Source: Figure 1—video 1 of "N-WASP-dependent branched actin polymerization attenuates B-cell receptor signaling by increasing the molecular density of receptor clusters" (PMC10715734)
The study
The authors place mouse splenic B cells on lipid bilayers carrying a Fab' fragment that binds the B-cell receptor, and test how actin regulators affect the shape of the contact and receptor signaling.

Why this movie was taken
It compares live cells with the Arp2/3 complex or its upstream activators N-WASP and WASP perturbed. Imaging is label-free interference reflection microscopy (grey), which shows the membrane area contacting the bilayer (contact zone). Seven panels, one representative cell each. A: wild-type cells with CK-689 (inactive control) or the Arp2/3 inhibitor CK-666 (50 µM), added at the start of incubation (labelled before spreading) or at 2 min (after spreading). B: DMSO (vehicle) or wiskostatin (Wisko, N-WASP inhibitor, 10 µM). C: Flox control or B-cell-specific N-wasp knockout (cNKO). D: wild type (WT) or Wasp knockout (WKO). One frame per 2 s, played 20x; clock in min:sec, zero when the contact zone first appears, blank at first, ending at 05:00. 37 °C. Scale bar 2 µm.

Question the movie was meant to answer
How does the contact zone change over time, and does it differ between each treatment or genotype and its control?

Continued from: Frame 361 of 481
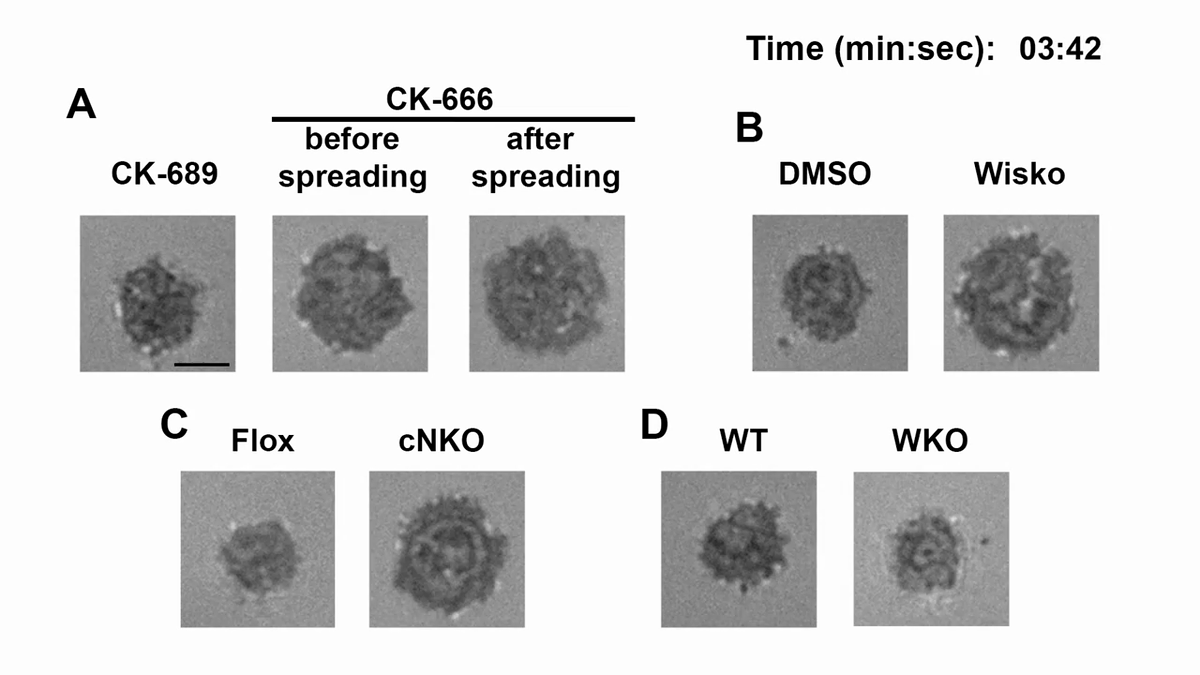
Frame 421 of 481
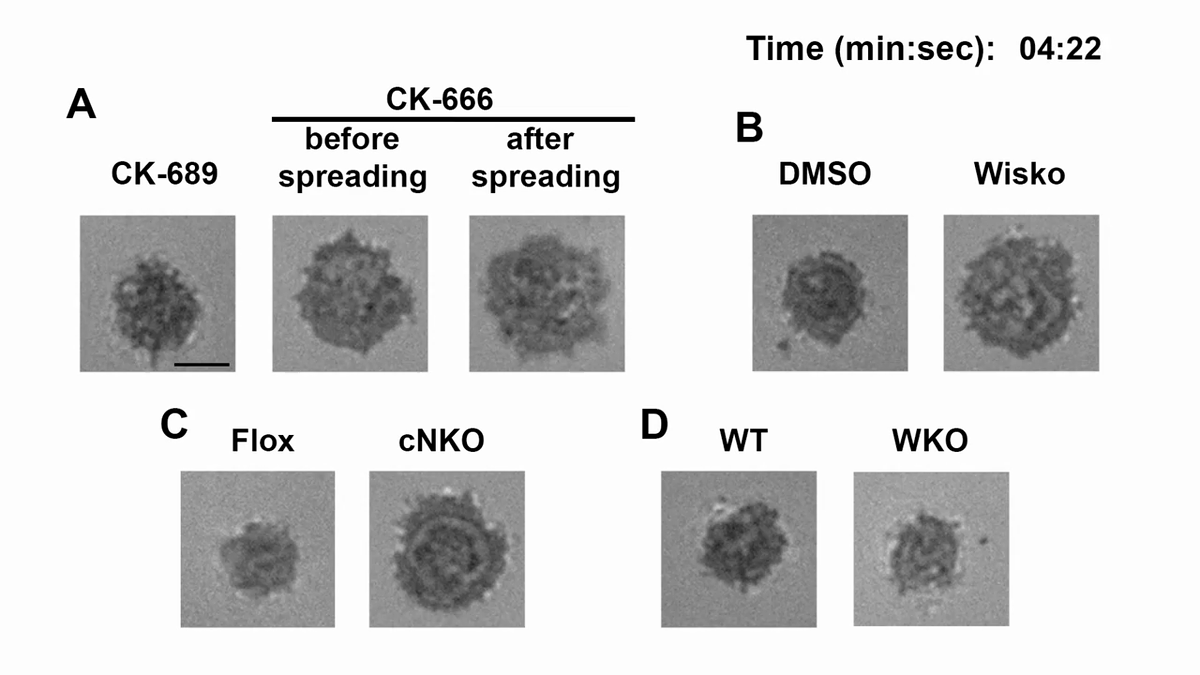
The broad contacts are holding: the N-WASP- and Arp2/3-inhibited cells show no late contraction, and the CK-666-after cell has stopped enlarging. The Wisko, cNKO and both CK-666 cells keep their spread area while small teeth form and withdraw at their margins. Some actin-driven edge movement therefore probably continues, without enough coordinated inward pull to overcome adhesion through the BCR–Fab′ bonds.

Much of the Wisko cell's pale centre darkens again, so its detachment was partly reversible. The CK-666-after cell instead gains lifted spots and a more notched flank, perhaps from a weakened cortex, but its outer reach is nearly unchanged. The cNKO ring still encloses much the same area, arguing for a ridge rather than an inward-moving contractile front.

WKO has largely stopped tightening; it fluctuates between squarer and rounder outlines as its pale fringe fades, perhaps as overhanging membrane is drawn in. WT still creeps inward slowly, and membrane lifts visibly along one edge, as if that margin is being peeled from the bilayer. DMSO and Flox remain small, and CK-689 has regained a little area, so a contracted contact can relax slightly.

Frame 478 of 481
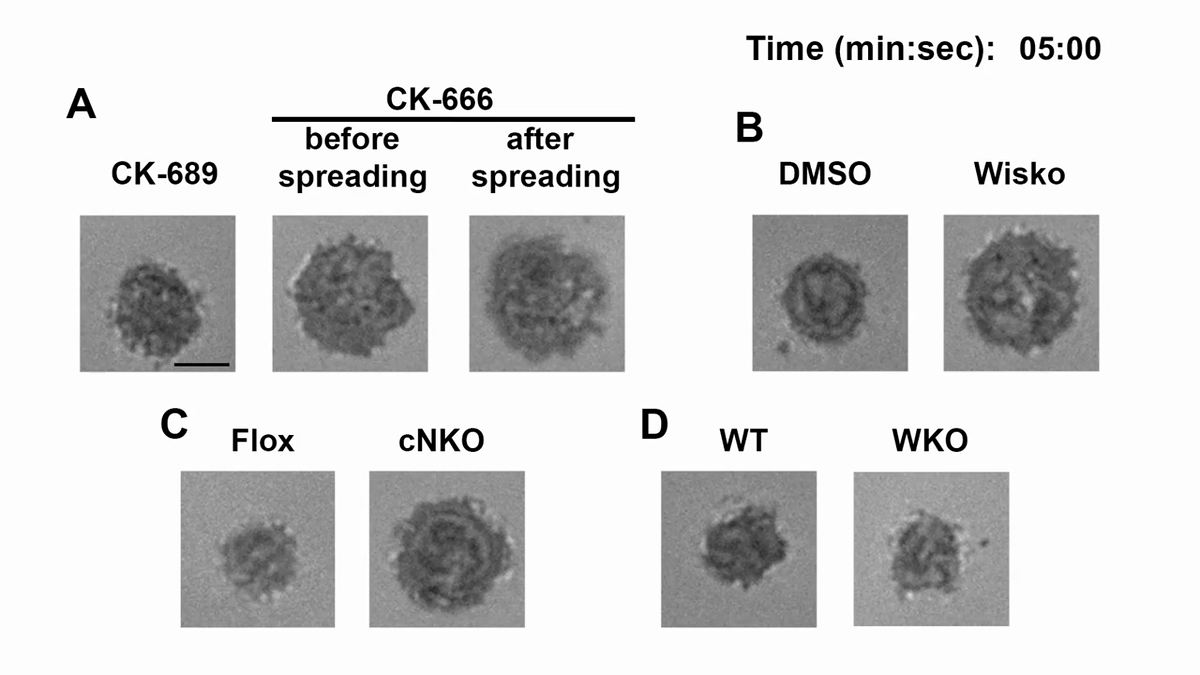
The contacts end the five minutes in two groups: CK-689, DMSO, Flox and the WASP pair are compact (about 6–9 µm²), while Wisko, cNKO and both CK-666 cells remain broad (about 14–16.5 µm²). The CK-666-before cell withdraws its upper point, pushes out a corner on one flank and peels slightly at the opposite edge, ending a little larger, so local protrusion and retraction continue without drawing in the whole contact. WT is still shrinking, to about two-thirds of its largest contact.

The cNKO ring breaks into partial arcs while the outline stays broad, so it is a long-lived but changeable ridge. DMSO's ring instead sharpens, and Wisko's centre lifts again in a bright patch. WKO adhesion still fluctuates, notching one edge.

Together, these cells suggest that N-WASP-activated Arp2/3 is needed more for contraction than for spreading, whereas WASP is dispensable for contraction. Early CK-666 slowed spreading without preventing it. In earlier work, N-WASP-deleted B cells did contract, but only at about 7 min (PMC3818172), so this recording cannot separate delay from failure. With one cell per condition, and DMSO showing little measurable shrinkage, the reading remains provisional.

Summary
A B cell meeting membrane-bound Fab′ spreads its contact, probably by actin-driven protrusion held in place by BCR–Fab′ bonds. It can then contract, which in earlier work involves actomyosin. From an empty bilayer, scattered footholds merged into fuller contacts within about 40 s. The CK-689 cell peaked near 10.7 µm² at about 00:54, shrank by a quarter by 02:22, then regained a little. Flox lost about 15% from its peak and DMSO about 10%, much of it regained. WT lost about a third, mostly after 01:42 and still continuing at 05:00. Wisko, cNKO and CK-666-before cells roughly doubled past 00:42, to 14–15 µm². The CK-666-after cell was well spread when drug arrived at 02:00; it then expanded by a further quarter or so by 03:42 and never contracted. WKO adhered patchily and spread less than WT but narrowed by about a quarter, mainly by 03:42. Margins of the broad cells kept forming and losing small teeth. The likely reading is that N-WASP-activated Arp2/3 supports the switch from spreading to contraction. Actin and myosin were not visible here; in a companion recording of other cells, a DMSO cell built a myosin II ring as it shrank, while a Wisko cell showed only weak myosin.

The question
Partly answered. Control contacts spread and then shrank by differing amounts: compare CK-689 at 00:54 and 02:22, Flox and DMSO at 01:06 and 02:22, and WT at 01:06 and 05:00. CK-666 before spreading slowed growth mainly between 00:16 and 00:28, but that contact ended broad. CK-666 after spreading left a contact that still enlarged, though this cell had not begun contracting by 02:00, so a late contractor is hard to exclude. Wisko and cNKO ended about twice as large as their controls (03:42 and 05:00); wiskostatin can act through other targets (PMC2527559), so the matching knockout matters. WKO contracted like WT, from a smaller maximum, as in earlier work (PMC3818172). There, N-WASP-deleted cells contracted late, at 7 min, so five minutes cannot separate delay from failure. The contrast in final state is clear, but one cell per condition cannot give population rates, variability or statistical support.

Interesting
1. Concentric pale rings appear in cNKO by 03:02 and in contracted DMSO by 05:00. They could be membrane ridges over actin arcs, unrelated to net contraction; formin-built actomyosin arcs are known in B-cell synapses with integrin ligand (PMC9142150). I am fairly sure of the uneven height, but unsure of the cause. Simultaneous interference and F-actin/myosin imaging, with multi-wavelength height measurement, would test this.

2. The CK-666-after cell keeps spreading under the drug, and its actin footprint in a companion recording widens too. Arp2/3-built actin may normally supply the inward pull that balances protrusion, leaving formin-built filaments or adhesion to win; incomplete inhibition, or spreading that would have continued anyway, is also possible. Confidence is high that it grew, low on mechanism. Adding CK-689 at 02:00 as a matched control, then depleting formins, would separate these.

3. WKO reaches outward before its membrane adheres closely (00:42), and a gap remains at 01:42. WASP might help flatten surface folds or bring receptors to the bilayer. Confidence is low, since landing angle could do the same. Scoring adhesion delay across many cells, with WASP re-expression and labelled Fab′ clusters, would test it.

